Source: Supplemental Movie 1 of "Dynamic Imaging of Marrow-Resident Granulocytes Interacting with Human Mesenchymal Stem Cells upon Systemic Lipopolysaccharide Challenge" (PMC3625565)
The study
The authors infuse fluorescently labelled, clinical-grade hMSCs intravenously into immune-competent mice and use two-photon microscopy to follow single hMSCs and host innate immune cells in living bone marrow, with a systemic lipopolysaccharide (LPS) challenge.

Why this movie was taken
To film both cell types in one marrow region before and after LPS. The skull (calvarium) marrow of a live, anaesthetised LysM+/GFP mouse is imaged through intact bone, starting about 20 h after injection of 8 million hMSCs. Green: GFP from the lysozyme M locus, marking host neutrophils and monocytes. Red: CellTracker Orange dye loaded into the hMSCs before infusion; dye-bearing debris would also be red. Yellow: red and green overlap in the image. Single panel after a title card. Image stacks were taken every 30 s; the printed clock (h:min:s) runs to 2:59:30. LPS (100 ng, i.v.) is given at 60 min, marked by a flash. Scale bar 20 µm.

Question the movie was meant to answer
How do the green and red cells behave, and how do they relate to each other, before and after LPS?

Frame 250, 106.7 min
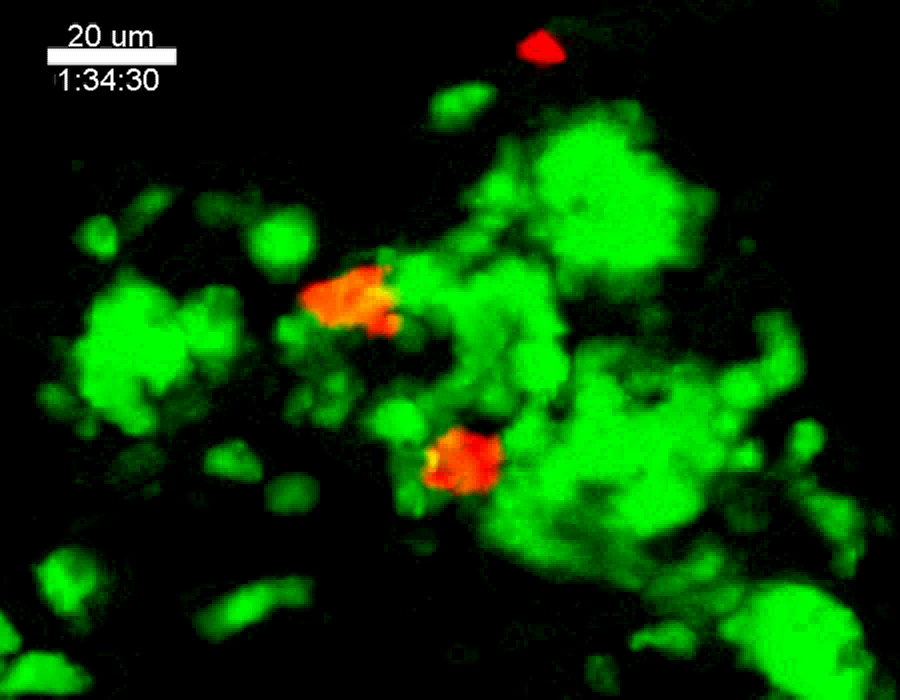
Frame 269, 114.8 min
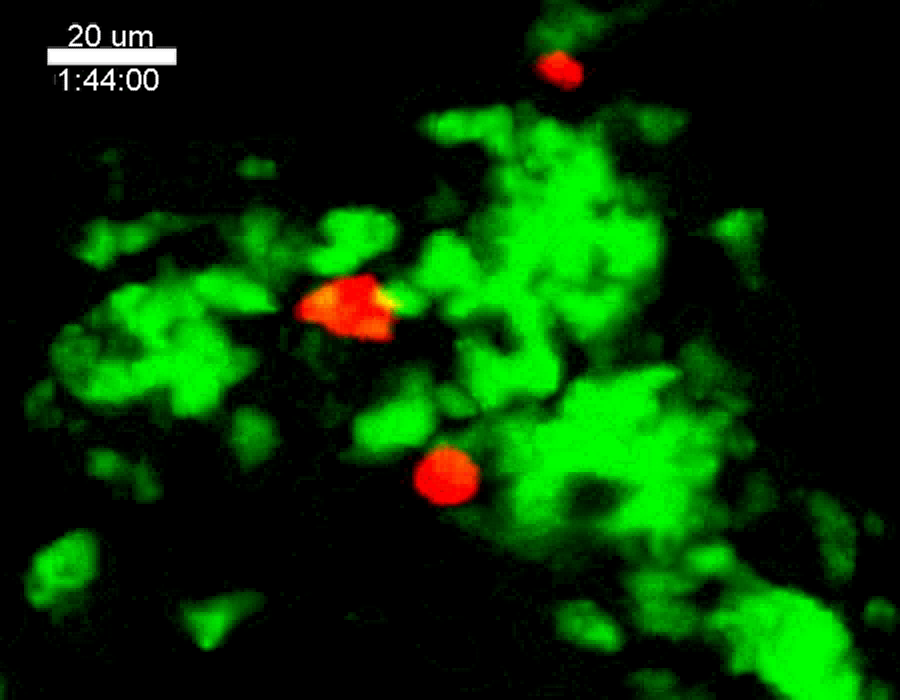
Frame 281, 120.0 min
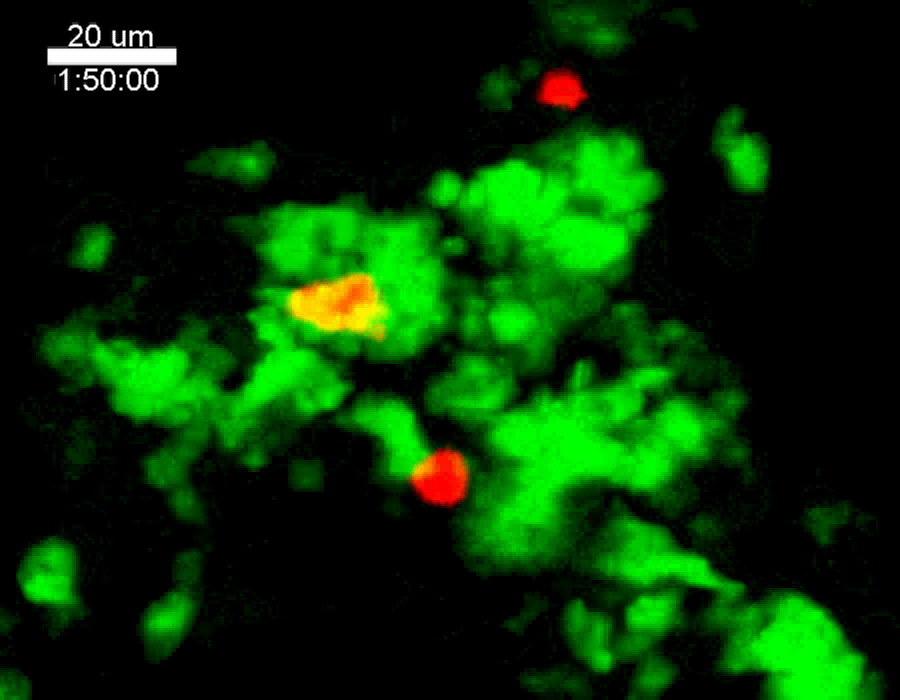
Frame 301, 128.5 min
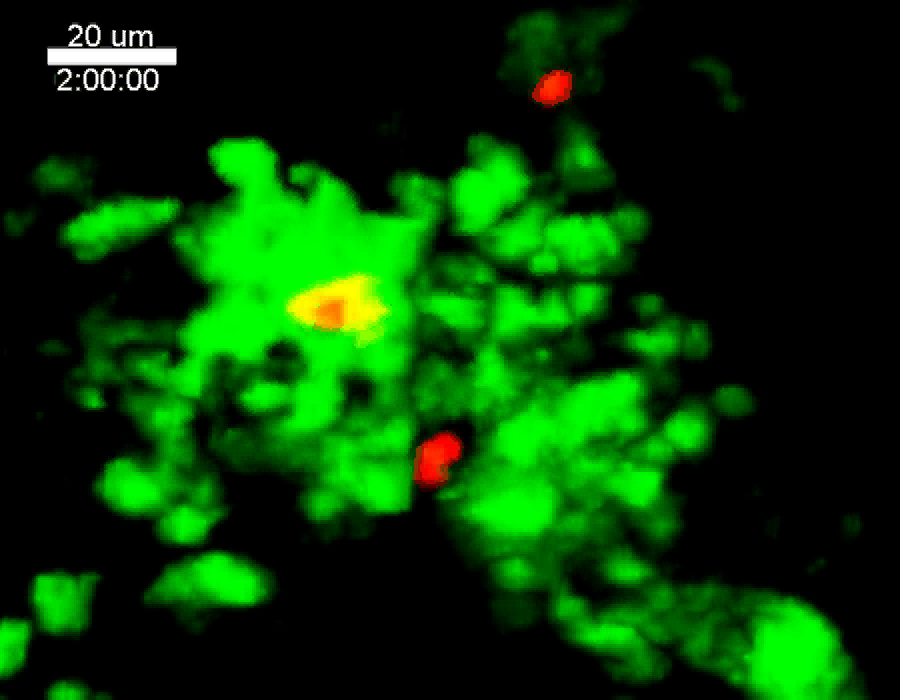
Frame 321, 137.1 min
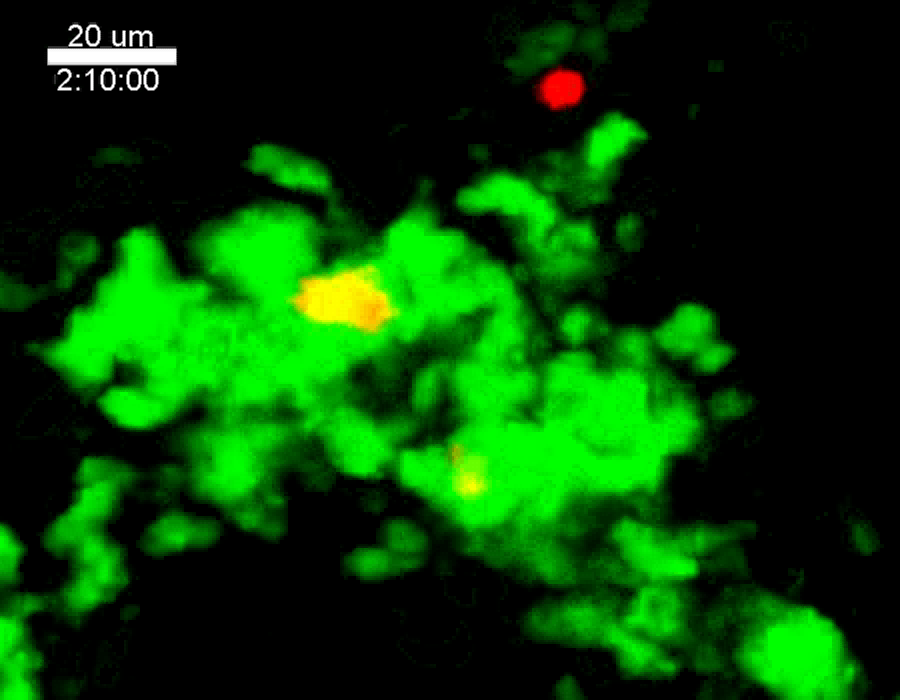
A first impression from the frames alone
Rapid convergence encases one human body about 47-54 min after LPS. Seen: the body has only separate neighbours and little overlap until about 1:46. Cells then close from both sides within minutes, and by 1:53:30 almost all of the body overlaps GFP. The cluster grows to nearly 40 µm by 2:00. The cord and isolated bodies stay mostly uncovered during this period. Inference: this resembles a local swarm onto one target, possibly by relay signalling, while the body remains about 15 µm long. One site cannot separate attraction to human material from chance clustering, which also occurred before LPS.

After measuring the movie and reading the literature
Immune cells mass over one human cell
About 47 to 56 minutes after a bacterial toxin was given, mouse immune cells piled up over one of three human-cell bodies in the skull marrow, an event the authors already describe as swarming, but similar piles form away from these bodies and the flat movie cannot show that the body was wrapped or that it attracted the cells.

The tests that would show cause came out against it or cannot be run. Neither flow nor tracked cells move towards this body more than towards other marrow points. Clusters do not start at human bodies clearly more often than chance. Depth, saline, beads and receptor blockade cannot be tested on this flat movie.

What is seen is still striking, at 1 of 3 bodies in one mouse. Coverage of the mid-left body climbs from 0.1-0.2 at 1:47 to 0.93 at 1:50 and 1.0 from 1:53. Local GFP triples, the largest rise in the field. Whole-marrow GFP stays flat while marrow beyond 30 µm loses about a third, so signal is redistributed towards this place. That fits gathering, and conflicts with the null approach tests, which are limited by crowding, 30-s steps and missing depth. The body keeps its size for about 20 more minutes.

The first reader's wording needs narrowing. The body had been almost fully covered at 0:40, before LPS. The lower body was also covered from about 2:08.

Clusters are common here. Two large ones preceded LPS, 24 and 43 µm from this body. Of ten large clusters, one began at a body, 2.5 µm away; random placement does as well in 5-37% of trials, depending on settings. The peak had moved 31 µm off by 2:12. I put the chance that the body or its niche helped fix the cluster at 45%, chance placement at 40%. A relay signal is untested.

The source paper reports the event: swarming around some hMSCs by 50 min after LPS, other swarms without labelled hMSCs, and these frames in Fig. 3a. Its flux index shows net approach to this body, but already before LPS. The nearest other paper shows neutrophils swarming onto and engulfing human MSCs in mouse liver after LPS.

One loose end remains. The paper's GFP traces for the top and lower bodies match mine (r about 0.9), but the trace for this body is flat where mine rises about 2.2-fold (r = -0.32). Either the cluster sat at another depth, which would undo 'encases', or the panel is wrong. Counting GFP in a 20-µm sphere in the raw stack would decide. Movie 2 does not repeat the event, but has no comparable intact body. In sum: a real, already published gathering; attraction and wrapping remain unproven.

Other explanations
1. Chance placement of a roaming cluster over A: about 40%. For: 1 of 10 large clusters at a body; placement p 0.05-0.37; no measured approach. Against: the 2.5-µm start and the large rise.
2. Depth overlap, cells above or below A (can coexist with either account): about 30%. For: the paper's GFP trace within 20 µm of this body (number 2) stays about 8-15 x 10^4 while my projected total rises about 2.2-fold; panels 1 and 3 fit my C and B (r 0.90, 0.91), panel 2 against A gives r -0.32 (14-16 points read by eye). The paper's contacts for body 2 rise only from about 4% to 5% at 60-90 min. A labelling or plotting error would also explain the mismatch. Against: core-minus-ring GFP at A is -2.5 versus a shifted-mask median of +27, but inside the 10-90% control range, so inconclusive.
3. Drift or gain change: under 5%. Whole-marrow GFP is flat and C does not follow A.
4. LTB4-type relay: untested; no recruitment wave found.
5. The cluster consumes the body: not seen during the event (area and length hold to about 2:15); later shrinkage may be uptake, dye loss or reshaping.

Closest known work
PMC3625565 (source, opened): the same event, called swarming and shown in Fig. 3a. Left over: the minute-scale coverage curve, pre-LPS coverage, and the mismatch with Fig. 3b panel 2.
PMC6998265 (nearest other paper, opened in passages): after LPS in LysM-GFP mice, neutrophils migrate to, contact, swarm and engulf human cord-blood MSCs. Same reporter and human cells; differs in organ (liver), MSC source and timing.
PMC9038224 (review, opened in passages): transient swarms dissolve and re-route to other clusters; same general behaviour, no marrow or MSC case in the passages read.
PMC7372224, PMC8298094, PMC11189170: abstracts only, on wound swarms, pioneer-cell swarms and bone-implant swarms.

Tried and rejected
Repeats, drift and gain: do not explain it. Inward flow and spot approach: null or outward at A. Core-dip depth test: inconclusive. Cluster placement against random marrow points, ten settings: p 0.05-0.37, not decisive; the single-setting estimate of 6-24% was too narrow. My earlier claim that much of the gain came from other depths is withdrawn: whole-marrow GFP is flat while distant marrow loses GFP. Fig. 3b was read by eye, not digitised.

